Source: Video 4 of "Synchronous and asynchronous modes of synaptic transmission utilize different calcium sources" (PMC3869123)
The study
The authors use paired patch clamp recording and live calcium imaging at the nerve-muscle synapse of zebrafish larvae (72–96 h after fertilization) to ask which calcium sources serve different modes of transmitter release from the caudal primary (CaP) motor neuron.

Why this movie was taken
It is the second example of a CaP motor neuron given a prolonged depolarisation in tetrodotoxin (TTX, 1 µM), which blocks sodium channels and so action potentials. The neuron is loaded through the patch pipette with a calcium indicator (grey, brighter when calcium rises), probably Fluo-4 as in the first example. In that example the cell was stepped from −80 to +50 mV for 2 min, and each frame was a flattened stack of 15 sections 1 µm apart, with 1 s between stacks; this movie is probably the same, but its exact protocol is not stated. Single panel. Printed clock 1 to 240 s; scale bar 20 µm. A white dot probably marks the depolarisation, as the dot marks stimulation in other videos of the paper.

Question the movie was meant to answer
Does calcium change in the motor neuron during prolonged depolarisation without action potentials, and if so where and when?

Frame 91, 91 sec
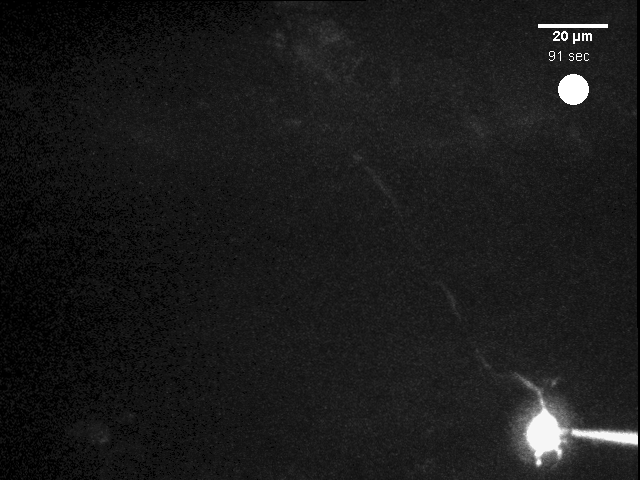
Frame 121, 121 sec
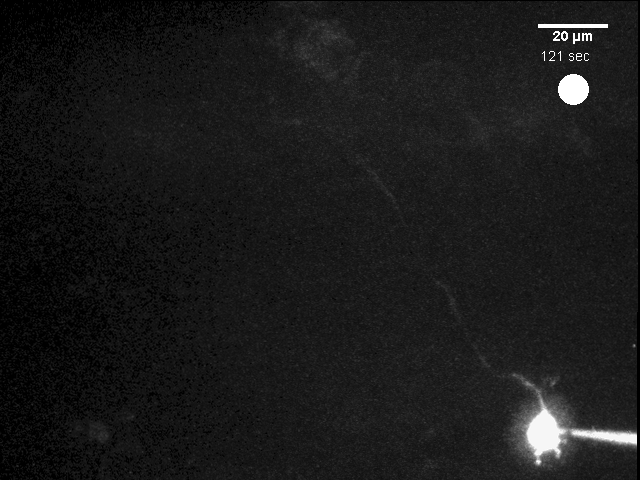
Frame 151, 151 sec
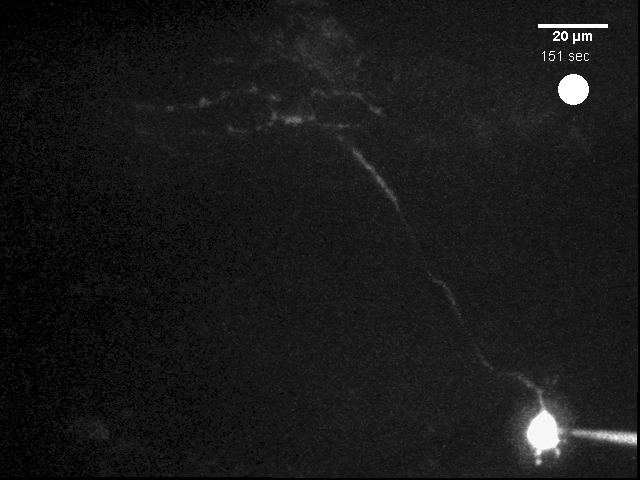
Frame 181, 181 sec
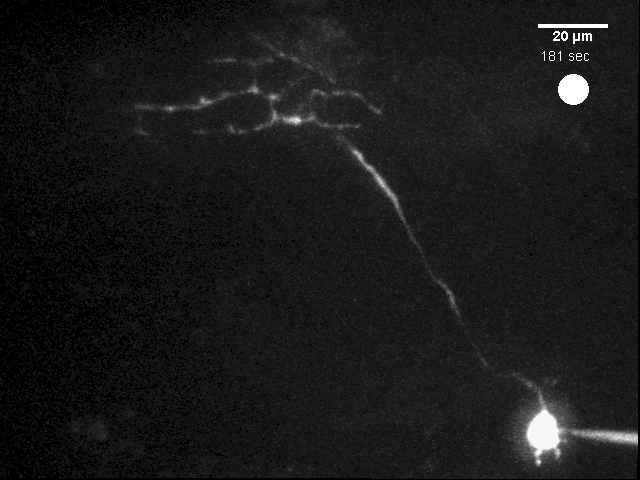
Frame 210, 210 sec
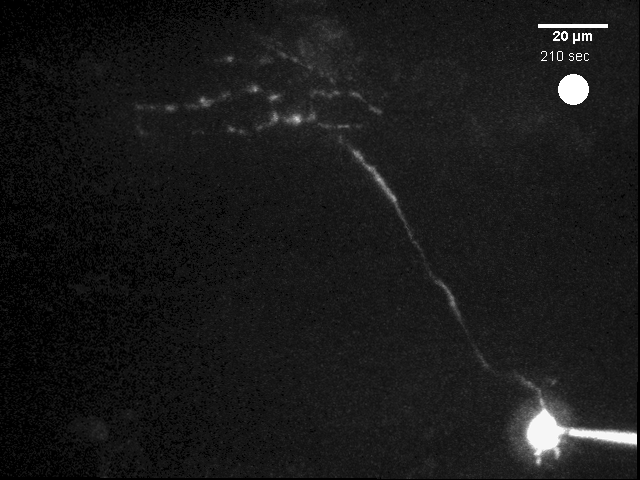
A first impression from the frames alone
The arbor lights up before the proximal wave could have reached it. Seen: the front covers about 20 µm of axon in about 4 s (near 5 µm/s) and reaches 39–50 µm at about 133 s. The axon 75–95 µm out and the first varicosities already begin rising at 130–135 s. At 137 s faint varicosities are visible through the arbor core and along branches well beyond it, and by 144 s the arbor outline is clear. At a constant 5 µm/s the front would reach 75 µm at about 139 s, and the core, more than 100 µm out, several seconds after that. Inference: this may not be one outward wave. The distal compartment may start on its own from a shared trigger, such as a voltage change or step end sensed everywhere at once, with a local flare in the proximal axon alongside. The alternative is a wave that accelerates strongly beyond 50 µm. Either reading changes the picture of a wave simply delivering calcium to the terminals.

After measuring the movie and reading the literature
Nerve endings brighten before calcium wave could arrive
In one depolarised zebrafish motor neuron with action potentials blocked, the far axon and nerve endings start to brighten almost together while a slow calcium wave from the cell body has covered less than half the distance to them; a second cell did not do this, and the cause is untested.

The voltage trace, faster imaging and mid-axon block that would settle the cause do not exist in these files, and the sister TTX cell does not repeat the result. What follows is one event in one of two cells.

In this motor neuron, held depolarised with sodium channels blocked, calcium starts to rise in the far axon and nerve endings before the visible wave from the cell body should have reached them. I traced the axon from soma to branch tips and followed brightness along it.

Near the soma a brief signal moves outward at about 5 µm/s. At that speed it should begin at 84 µm at 138.8 s (136.2-140.0) and in the arbor after 141 s. Yet the axon at 72-96 µm starts at 131.0 s and the arbor at 131.5 s, when the front is near 45 µm. From 132-133 s both exceed all earlier flicker. Bright distal bins show no outward delay on average, although the core and extreme tips lag by about 2 and 3 s. The observation stands, and one constant-speed wave is rejected for this event.

It does not follow that nothing crossed the middle. The near-soma signal falls from 27% of its later rise at 41-46 µm to about 5% at 52-66 µm. That is close to both the detection limit and the distal level. A smaller, faster signal could have passed.

What set it off? The pipette starts dimming at 126-128.5 s, with the proximal event, while background and tissue show no matching change. I infer a change of clamp state or access, with depolarisation spreading along the axon and opening distal channels. Against this, the pipette's second change, near 190 s, brings no calcium rise, and the sharp event at 178-184 s has no pipette change. A step ending at 126 s also fits the clock, but TTX1 shows no rebound.

TTX1 runs outward over some 50 s. It shares only a pause near 45-50 µm and a slow distal creep before the sharp rise, visible as a foot in Figure 11B.

The paper cites this movie for a signal returning to the soma, which I see separately at 178-184 s. It says propagation ran from soma to boutons without failure, plots only TTX1, and does not mention the early distal rise. Passive spread of depolarisation into axons is known elsewhere. What is left is a real but single exception with an unknown voltage history.

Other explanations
1. One outward signal that shrinks and speeds up beyond 50 µm (about 35%). For: boutons conduct at 74 µm/s under GVIA and Figure 7D-E shows a separate proximal regime; the tips lag about 3 s; 52-66 µm carries 0.050, about the distal level. Against: distal slow ramp without a front; distal slope includes zero. This movie cannot separate it from the best explanation with confidence.
2. The step ended at 126 s (dot at 6 s + 120 s) and calcium rose on repolarisation (about 12%). For: exact timing. Against: TTX1 shows no rise after its nominal step end or pipette recovery; pipette recovers only at 190 s. The dot stays on to the end in both movies, so it cannot mark step end.
3. Dye, focus or brightness change without calcium (about 5%). Against: distal rise while soma and pipette dim, stable tissue and background.
4. Seal or access disturbance letting real calcium in (about 3% as a separate cause; otherwise part of the unknown pipette change).
5. One wave at one constant speed from soma to arbor: rejected for this event; predicted onset 138.8 s (136.2-140.0) at 84 µm, seen 131.0 s.

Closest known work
PMC3869123 (opened): nearest. Same movie and idea: slow TTX propagation, back-propagation, sources in axon and branch points, two regimes under GVIA. Left as new: in 1 TTX cell the distal axon and arbor start near-synchronously while the proximal front is near 45 µm, with a pipette change at the same time.
PMC9441593 (opened at passages): model of passive spread in mossy fibre axons; depolarisation alone gives small calcium currents at boutons. Same mechanism; different neuron, no slow wave, simulation only.
PMC3384623 (opened at passages): axonal calcium in TTX in interneurons; discusses passive somatic depolarisation opening axonal calcium channels as one explanation and tests receptors on the axon. Its reference list names Christie 2008 and 2011, not opened.
PMC5136543 (abstract only): review of presynaptic potential.
Seven searches found no such case in CaP neurons.

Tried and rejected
Drift or focus: small shifts, flat tissue brightness. Lamp or gain: smooth background. Plateau flicker: exceeded from 132-133 s. Comparing 50% times with onsets: redone with onsets, same answer. My earlier 'nothing at 52-60 µm' was withdrawn: 52-56 and 56-60 µm can only detect about 0.14 of full rise, and pooled 52-66 µm shows 0.050. Step-end rebound: absent in TTX1. Positive controls: the method finds TTX1's outward order and the 178-184 s event. Single-bin onsets in dim stretches are poor, with some early outliers (104-112 µm at 126.5 s), so pooled bins were used. A fraction-of-peak onset at 52-66 µm was unusable. A check returned nothing and was rewritten. The soma core is saturated; only its area was used.

